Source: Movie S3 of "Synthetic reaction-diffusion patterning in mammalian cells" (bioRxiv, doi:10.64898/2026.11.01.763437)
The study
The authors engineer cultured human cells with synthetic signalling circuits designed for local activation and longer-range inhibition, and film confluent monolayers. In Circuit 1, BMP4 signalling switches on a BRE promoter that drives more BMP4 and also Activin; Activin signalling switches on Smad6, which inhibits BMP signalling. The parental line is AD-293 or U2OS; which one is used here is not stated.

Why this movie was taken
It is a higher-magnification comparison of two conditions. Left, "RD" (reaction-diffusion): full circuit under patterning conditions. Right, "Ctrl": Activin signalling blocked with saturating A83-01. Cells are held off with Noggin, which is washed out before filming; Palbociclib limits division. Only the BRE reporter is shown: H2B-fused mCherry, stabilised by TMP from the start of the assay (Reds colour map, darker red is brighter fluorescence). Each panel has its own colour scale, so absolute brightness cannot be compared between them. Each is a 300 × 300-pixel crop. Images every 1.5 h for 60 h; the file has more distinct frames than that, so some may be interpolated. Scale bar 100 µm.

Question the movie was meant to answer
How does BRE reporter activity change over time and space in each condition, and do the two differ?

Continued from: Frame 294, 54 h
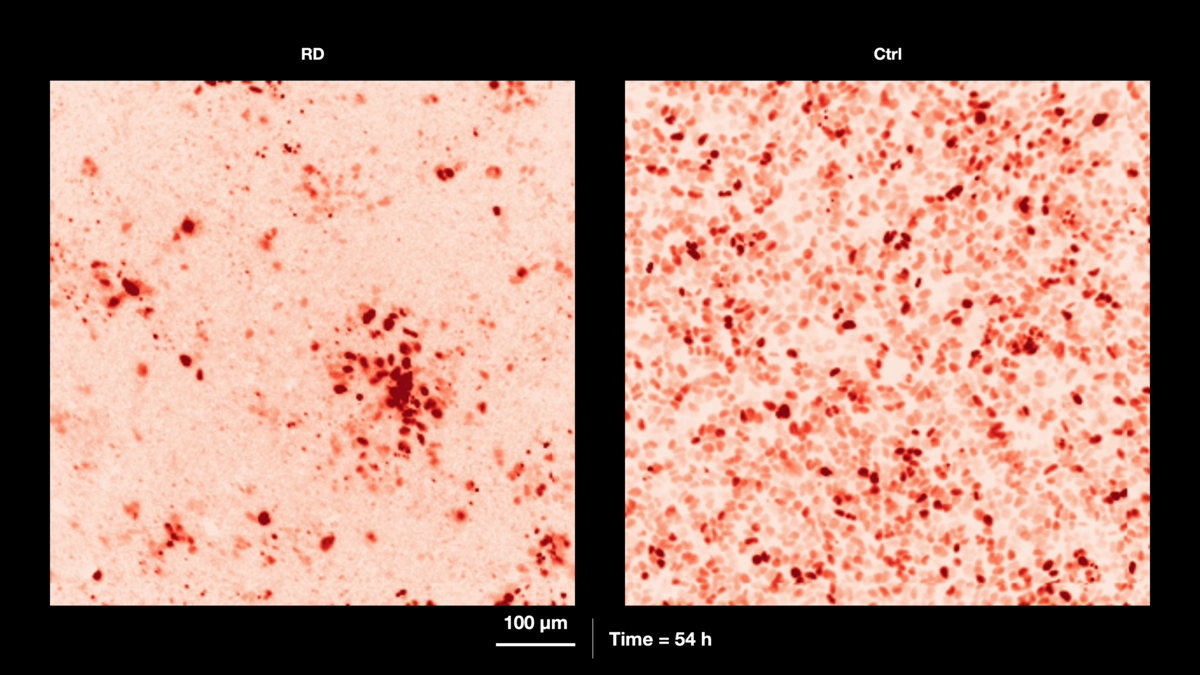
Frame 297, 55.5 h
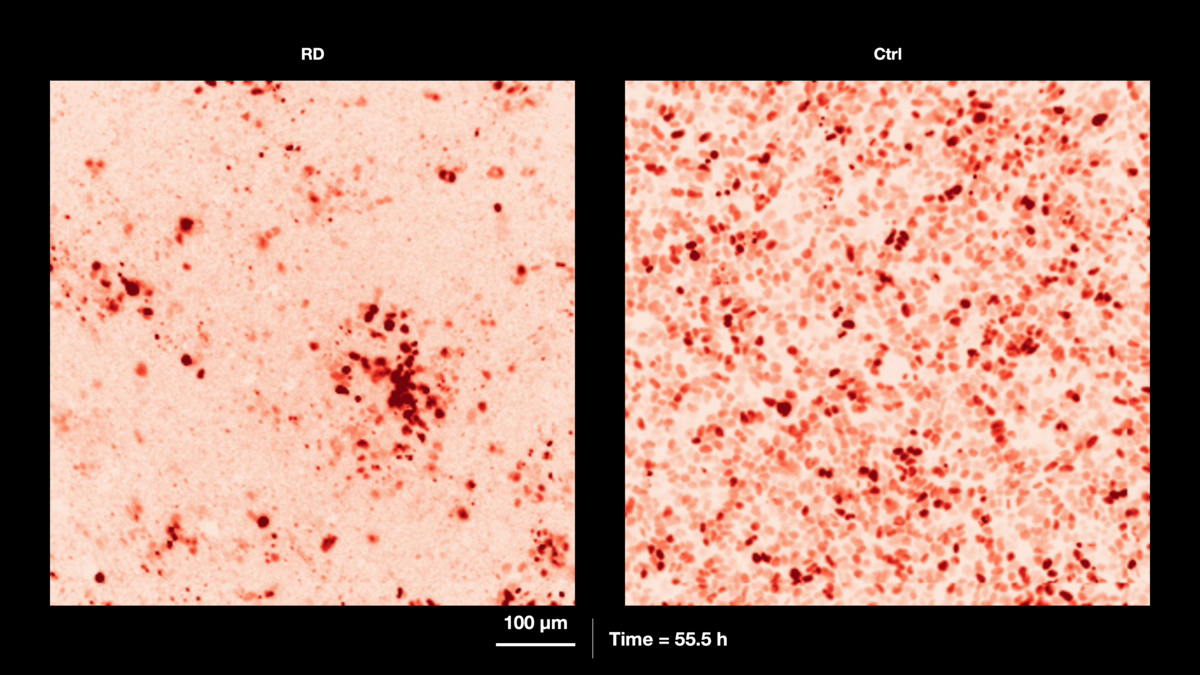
In RD, the circuit holds its pattern: the central patch keeps an intensely BRE-active core, claims no new territory, and the gaps stay sparse. The changes are within existing groups. Nuclei below and left of the core look smaller, paler or more spot-like. In the left-edge group a strong nucleus beside the largest one fades, while two others strengthen, so the group as a whole does not decline. The fading is too fast for Smad6 shut-off alone to clear stabilised H2B-mCherry, so nuclear movement, cell rounding, death or a small focus shift are likelier. Isolated strong cells persist without recruiting visible neighbours, which fits Activin–Smad6 restraint, although rounded or dying cells that no longer secrete BMP4 would look the same.

In Ctrl, BRE-active cells still fill the sheet and again add a few per cent of reporter while nuclei shift. The rise is spread over dim and bright cells alike, so self-activation has not reached a plateau.

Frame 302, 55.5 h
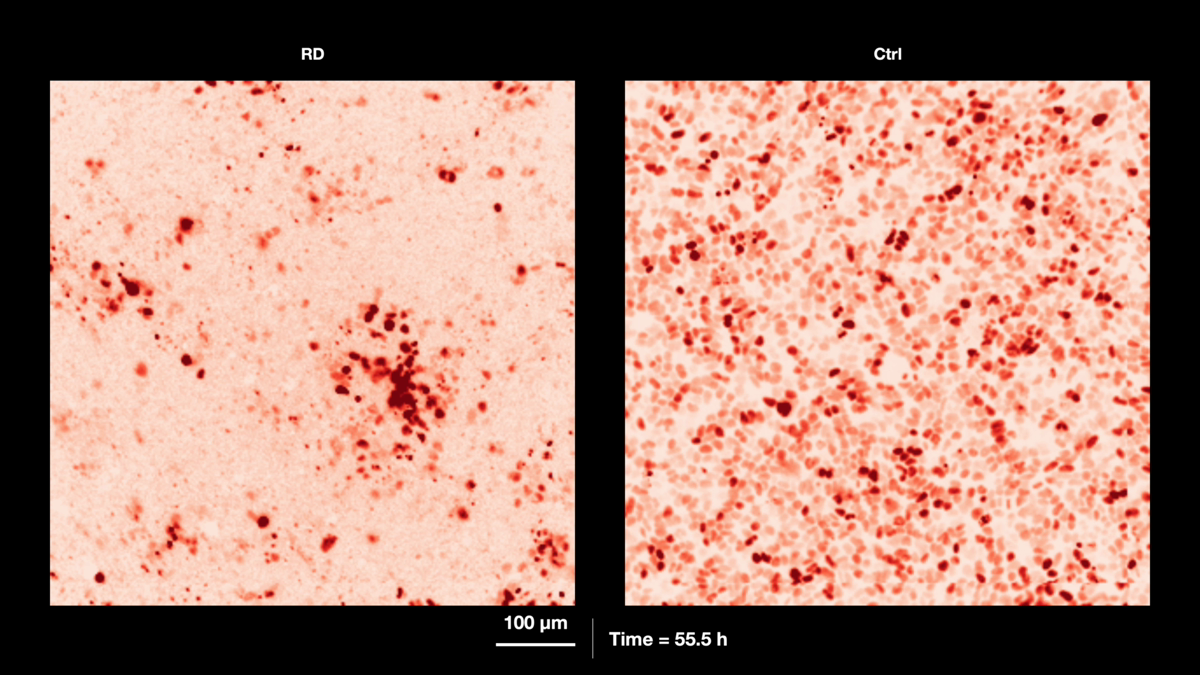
Neither sheet visibly changes here, because the clock stays at 55.5 h and the same nuclei keep their positions and H2B-mCherry intensities. No biological time has passed, so this stillness is not evidence that the RD pattern is stable, and it says nothing about whether Ctrl is approaching a plateau.

The state at this time point is as before. In RD, BRE-active cells remain confined to the dense central patch, a few smaller groups and isolated cells, with sparse gaps between them. In Ctrl, cells of widely varying intensity fill most of the sheet and have so far kept adding reporter. That difference still fits Activin–Smad6 confinement of BMP4 self-activation. Only later time points can show whether RD's smaller groups decline or recover and how long Ctrl keeps rising.

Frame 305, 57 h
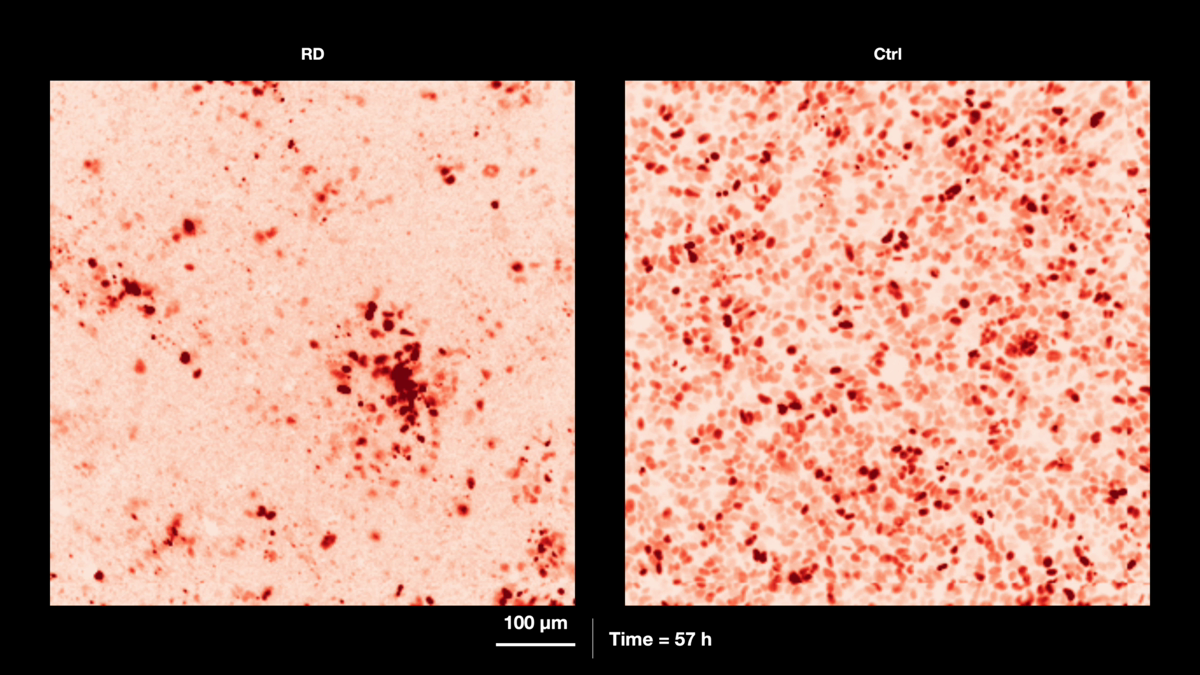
In RD, the circuit still holds its territory while active cells rearrange inside it. The central core stays intensely BRE-active, and the paler nuclei below it shift and spread slightly without the patch claiming new ground. The sheet between groups stays sparse, as expected if Activin–Smad6 still outweighs the BMP4 reaching it. Near the lower-central group, one strong rounded nucleus is replaced by two touching strong nuclei. That could be a division escaping Palbociclib, with display saturation hiding the halved reporter, or two stacked nuclei sliding apart; no mitotic figure is resolved. The lower-left group pales slightly. The upper of the two groups near the right edge looks softer but keeps its summed reporter, so movement or focus is likelier than loss, and the lower one brightens a little.

In Ctrl, active cells still fill the sheet and add another few per cent of reporter, so accumulation continues at a slower but steady pace. The pieces of the formerly lobed body form one compact mass beside paler nuclei, continuing to shift rather than reporting a change in BRE output.

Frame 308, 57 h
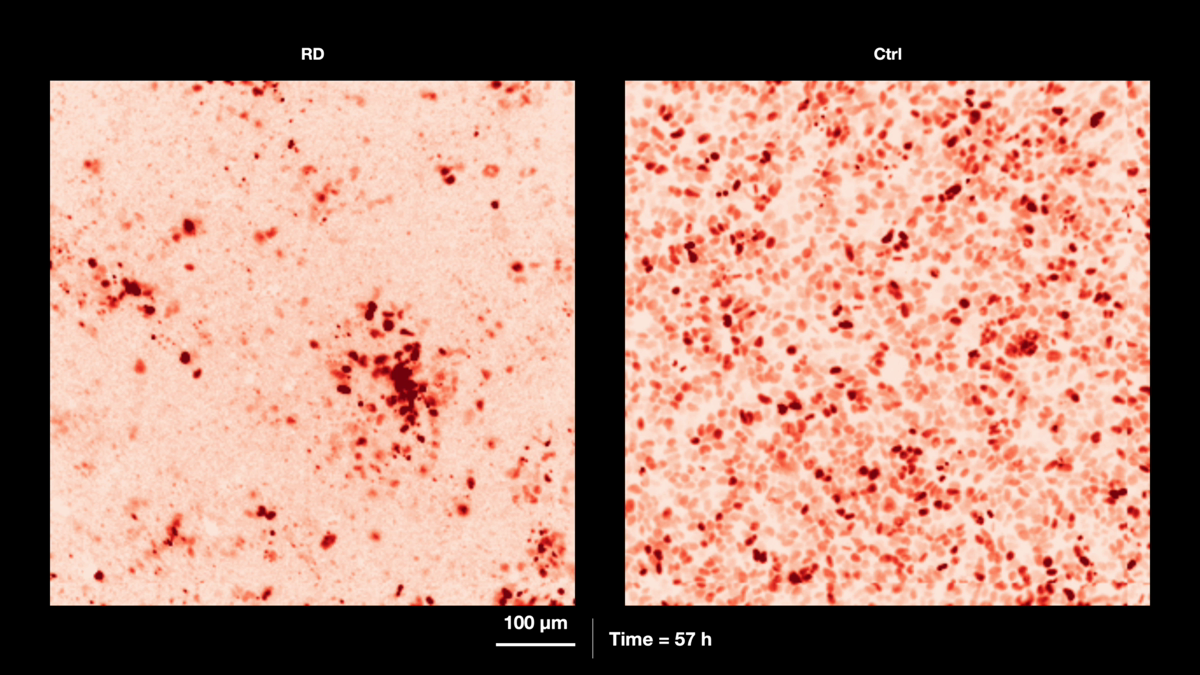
Neither sheet visibly changes, because the clock stays at 57 h and the same nuclei keep their positions and H2B-mCherry intensities. No biological time has passed, so this stillness says nothing about whether RD's pattern is stable or whether Ctrl is levelling off.

The state is therefore as described. In RD, BRE-active cells stay confined to the dense central patch, a few weaker groups and isolated cells, consistent with Activin–Smad6 restraining BMP4 self-activation between them. In Ctrl, cells of widely varying intensity fill nearly the whole sheet, apart from a few pale areas. The touching pair near RD's lower-central group is unchanged, so division and two stacked nuclei sliding apart remain equally open. If it was a division, later time points might show the two nuclei separating as distinct daughters, although stacked nuclei could also move apart.

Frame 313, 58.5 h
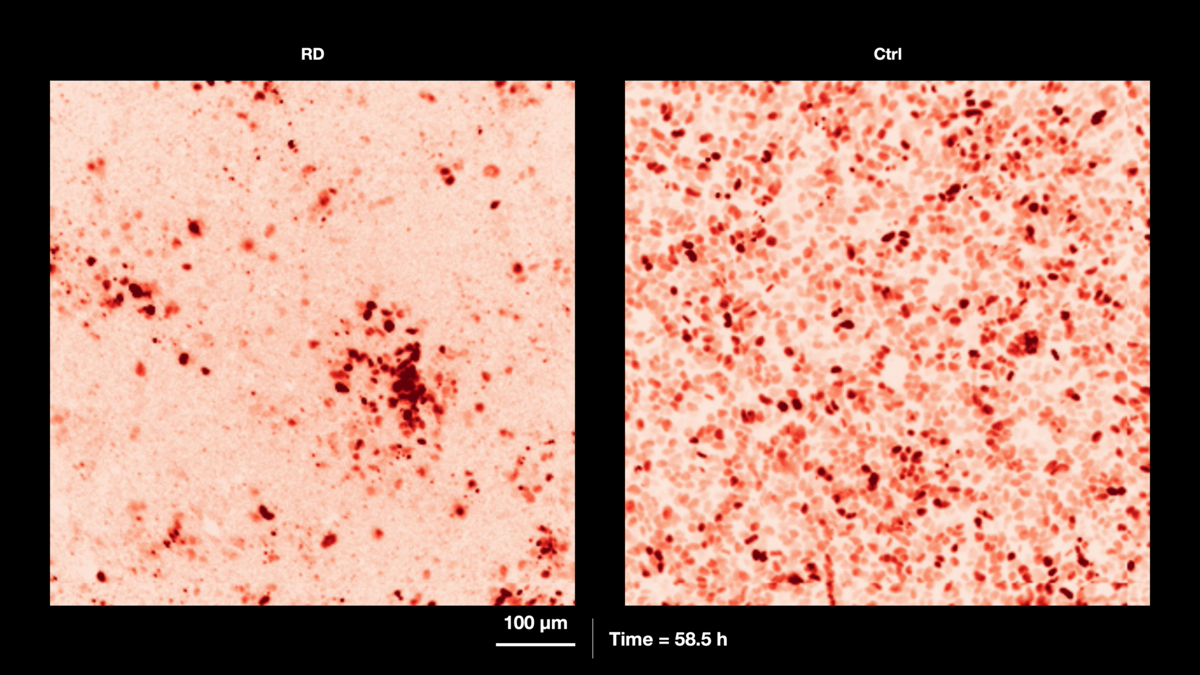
In RD, the circuit holds its territory for another interval while active cells move within it. The central core stays packed and intensely BRE-active, some nuclei below it grow paler or shift, and the patch hardly extends. The gaps stay sparse, still consistent with Activin–Smad6 outweighing the BMP4 that reaches them. Near the lower-central group, the touching pair closes into one compact, elongated body instead of separating. This favours nuclei sliding over each other over the division raised earlier, though daughters pressed together remain possible. Two isolated strong nuclei between the left-edge group and the central patch move apart, from about 24 to 31 µm, without visibly recruiting neighbours.

In Ctrl, active cells still fill the sheet and again gain a few per cent of reporter, so no plateau has been reached. The formerly lobed body packs into a tighter mass, continuing its movement. A thin streak at the lower edge lengthens; it is too long and narrow for a nucleus, so it is not new BRE activity.

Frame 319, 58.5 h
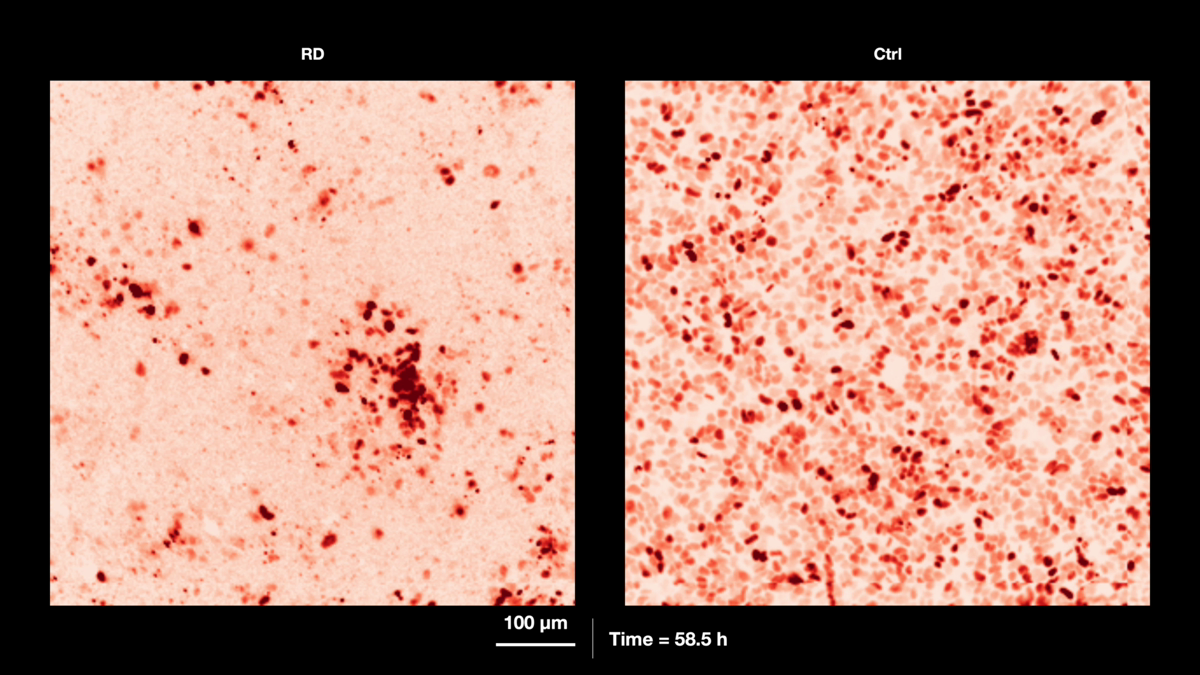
Neither sheet visibly changes, because the clock stays at 58.5 h and the same nuclei keep their positions and H2B-mCherry intensities. No biological time has passed, so this stillness does not show that RD's pattern is stable or that Ctrl has stopped accumulating reporter.

The state is therefore as described. In RD, BRE-active cells remain confined to the dense central patch, a few weaker groups and isolated cells, with sparse gaps that fit Activin–Smad6 restraint of BMP4 self-activation. In Ctrl, where Activin signalling is blocked, cells of widely varying intensity fill nearly the whole sheet. The compact body near RD's lower-central group is unchanged, so sliding nuclei remain likelier than division, but neither is settled. Ctrl accumulation is slower than at its peak but was still under way at the last change of time point, with little recording time left to reach a plateau.

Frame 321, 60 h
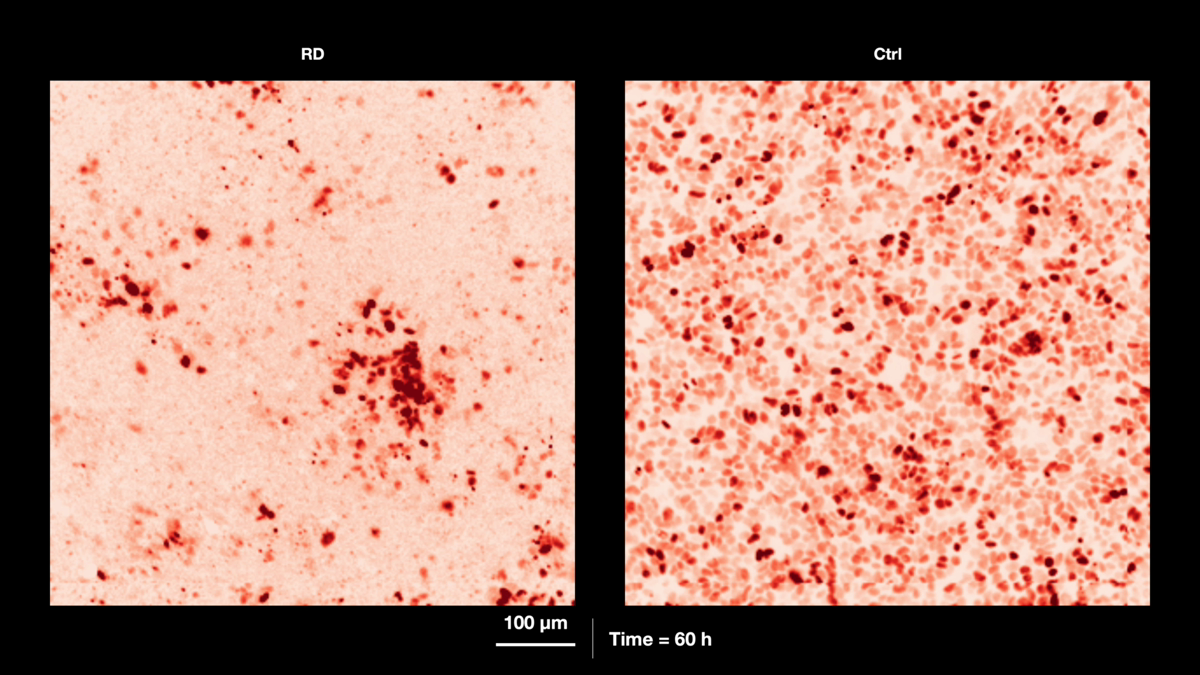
By 60 h the RD circuit still confines BRE activity. The central core stays packed and strongly active, and its nuclei loosen slightly so that small gaps show between them. Paler nuclei remain below it, and the patch hardly extends in this interval. The left-edge group, which had dimmed by about 51 h, has regained reporter since, so not every smaller group is failing. The gaps stay sparse, as expected if Activin–Smad6 outweighs BMP4 there. The two isolated nuclei left of the patch draw together again, so their earlier separation was reversible drift. The compact body near the lower-central group shows two lobes once more, leaving both stacked nuclei and paired daughters possible.

In Ctrl, active cells of varying intensity still fill most of the sheet and are still gaining reporter, about a tenth more than at 54 h. The rate is lower than at its peak, but there is no plateau.

Over the recording, blocking Activin signalling turns sparse, bounded patches into near sheet-wide activation. This supports Activin-dependent confinement, but one crop per condition cannot exclude differences in density or starting state. Nor can a stabilised reporter show which cells are still signalling.

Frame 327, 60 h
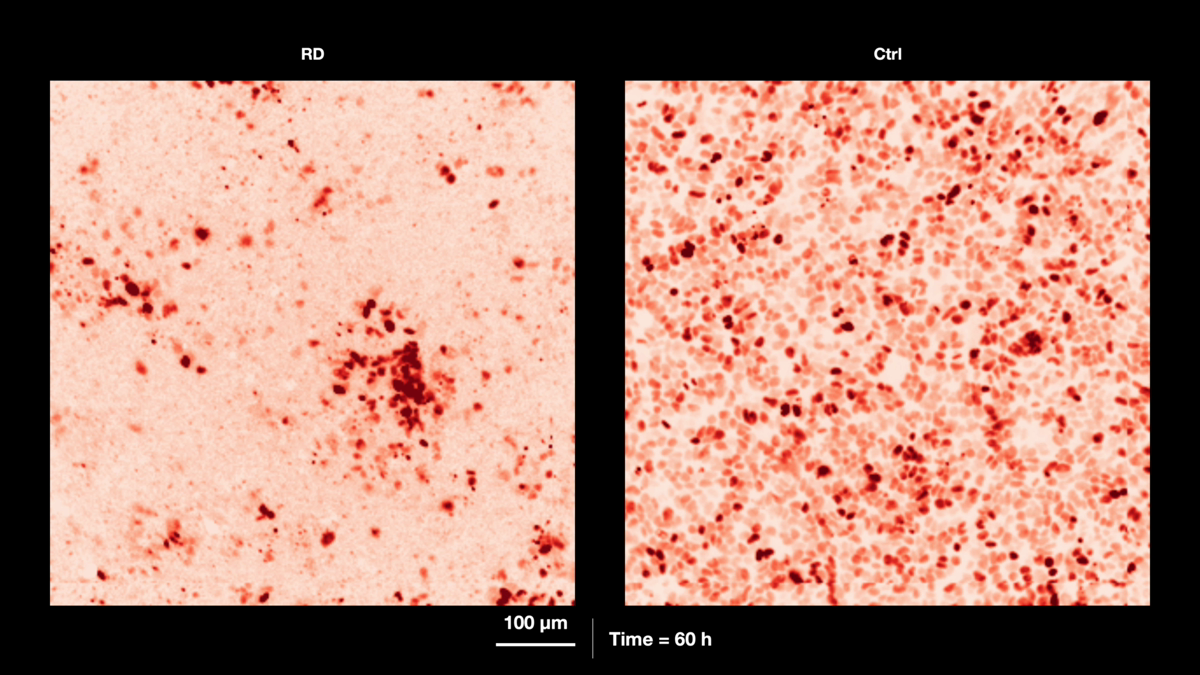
Neither sheet visibly changes, because the clock stays at 60 h and the same nuclei keep their positions and H2B-mCherry intensities. No biological time has passed, so this stillness says nothing about whether either pattern is stable.

The end state is therefore as described. In RD, BRE-active cells remain confined to the dense central patch, a few weaker groups and isolated cells, with sparse gaps that fit Activin–Smad6 restraint of BMP4 self-activation. In Ctrl, where A83-01 blocks Activin signalling, cells of widely varying intensity fill nearly the whole sheet apart from a few pale areas. Two questions stay open: where Ctrl would level off, since it was still rising when recording ended, and whether RD's fading groups have stopped signalling or lost cells through death, dilution or focus drift. A short-lived reporter or a direct readout of phosphorylated SMAD1/5 could help show which cells are still signalling.

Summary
Each sheet starts nearly silent at 0 h, as expected for BMP4 self-activation held off by Noggin. In RD, scattered cells begin to accumulate BRE-driven H2B-mCherry from about 4.5 h and become small multicellular patches by 16.5 h, consistent with local BMP4 recruitment. Total active area stops growing after about 21 h, as expected if Activin-induced Smad6 restrains BMP signalling. The groups then diverge: the lower-left one fades from about 18 h, others peak between 24 and 42 h and weaken, and the left-edge group dims and later recovers. The central patch instead strengthens, most clearly from about 39 to 48 h. It fills in and forms a dense core: its brightly active area nearly doubles from 39 to 60 h, with little change in overall radius.

In Ctrl, A83-01 removes the Activin brake. Scattered cells turn on faintly by 9 h, form loose clusters until about 25.5 h, then lose that clustering as activity fills the sheet. Reporter rises fastest around 30–38 h and more slowly afterwards, but still gains about a tenth between 54 and 60 h. Because the reporter is stabilised, both panels record accumulated output and show shut-off poorly.

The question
The conditions clearly differ in spatial pattern. Both begin as scattered cells. RD's strongest cells become ever more clustered, from about twice the chance number of strong neighbours at 9 h to more than three times at 60 h; Ctrl's are no more clustered than chance by 40.5 h, when most of the sheet is active. They also differ in time: RD's active area levels off while Ctrl never reaches a plateau.

Separate colour scales prevent comparing strength here, and the strongest nuclei are flattened by the display. Movies S1 and S2, which share a fixed range, show RD brighter at first and Ctrl overtaking it by about 33–40 h. The movie only partly answers mechanism. Smad6 and the ligands are not seen, but in Movie S1 the Activin reporter extends many tens of micrometres beyond the BRE-active cells of this same field, and it is almost absent in Movie S2, as a longer-range, A83-01-sensitive inhibitor predicts. Activin and BMP type I receptors can also compete for shared type II receptors [PMC8855587]; because A83-01 blocks kinase activity, the spread in Ctrl points more to Activin signalling than to such competition. One crop per condition cannot exclude differences in density or starting state, or establish regular spacing.

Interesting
1. RD's central patch has a second phase of growth after about 39 h, gaining roughly a fifth more reporter by 46.5 h while its nuclei draw into a core. Fading neighbours may release it from inhibition, or crowding may raise local BMP4. I am fairly confident of the gain, less of how much is cell movement, and not of its cause. Track all nuclei with a constitutive marker, and remove one patch to see whether its neighbours grow.

2. Several RD groups lose stabilised reporter, often alongside small fragment-like spots, while the central patch grows and the left-edge group recovers. Groups might compete through Activin, or prolonged signalling might kill cells. Fading is clear; death is uncertain, because dilution or focus drift could contribute. Add a caspase reporter and z-stacks, and pair a short-lived BRE reporter with phospho-SMAD1/5 staining.

3. Ctrl cells stay strikingly unequal despite near sheet-wide activation, yet by 40.5 h the strongest are scattered at random rather than clustered. That suggests cell-to-cell differences in circuit expression or BMP responsiveness more than local ligand peaks. The variation and its random placement are clear; its origin is a guess. Combine lineage tracing with a constitutive nuclear marker, and give uniform BMP4 to cells with ligand production disabled.

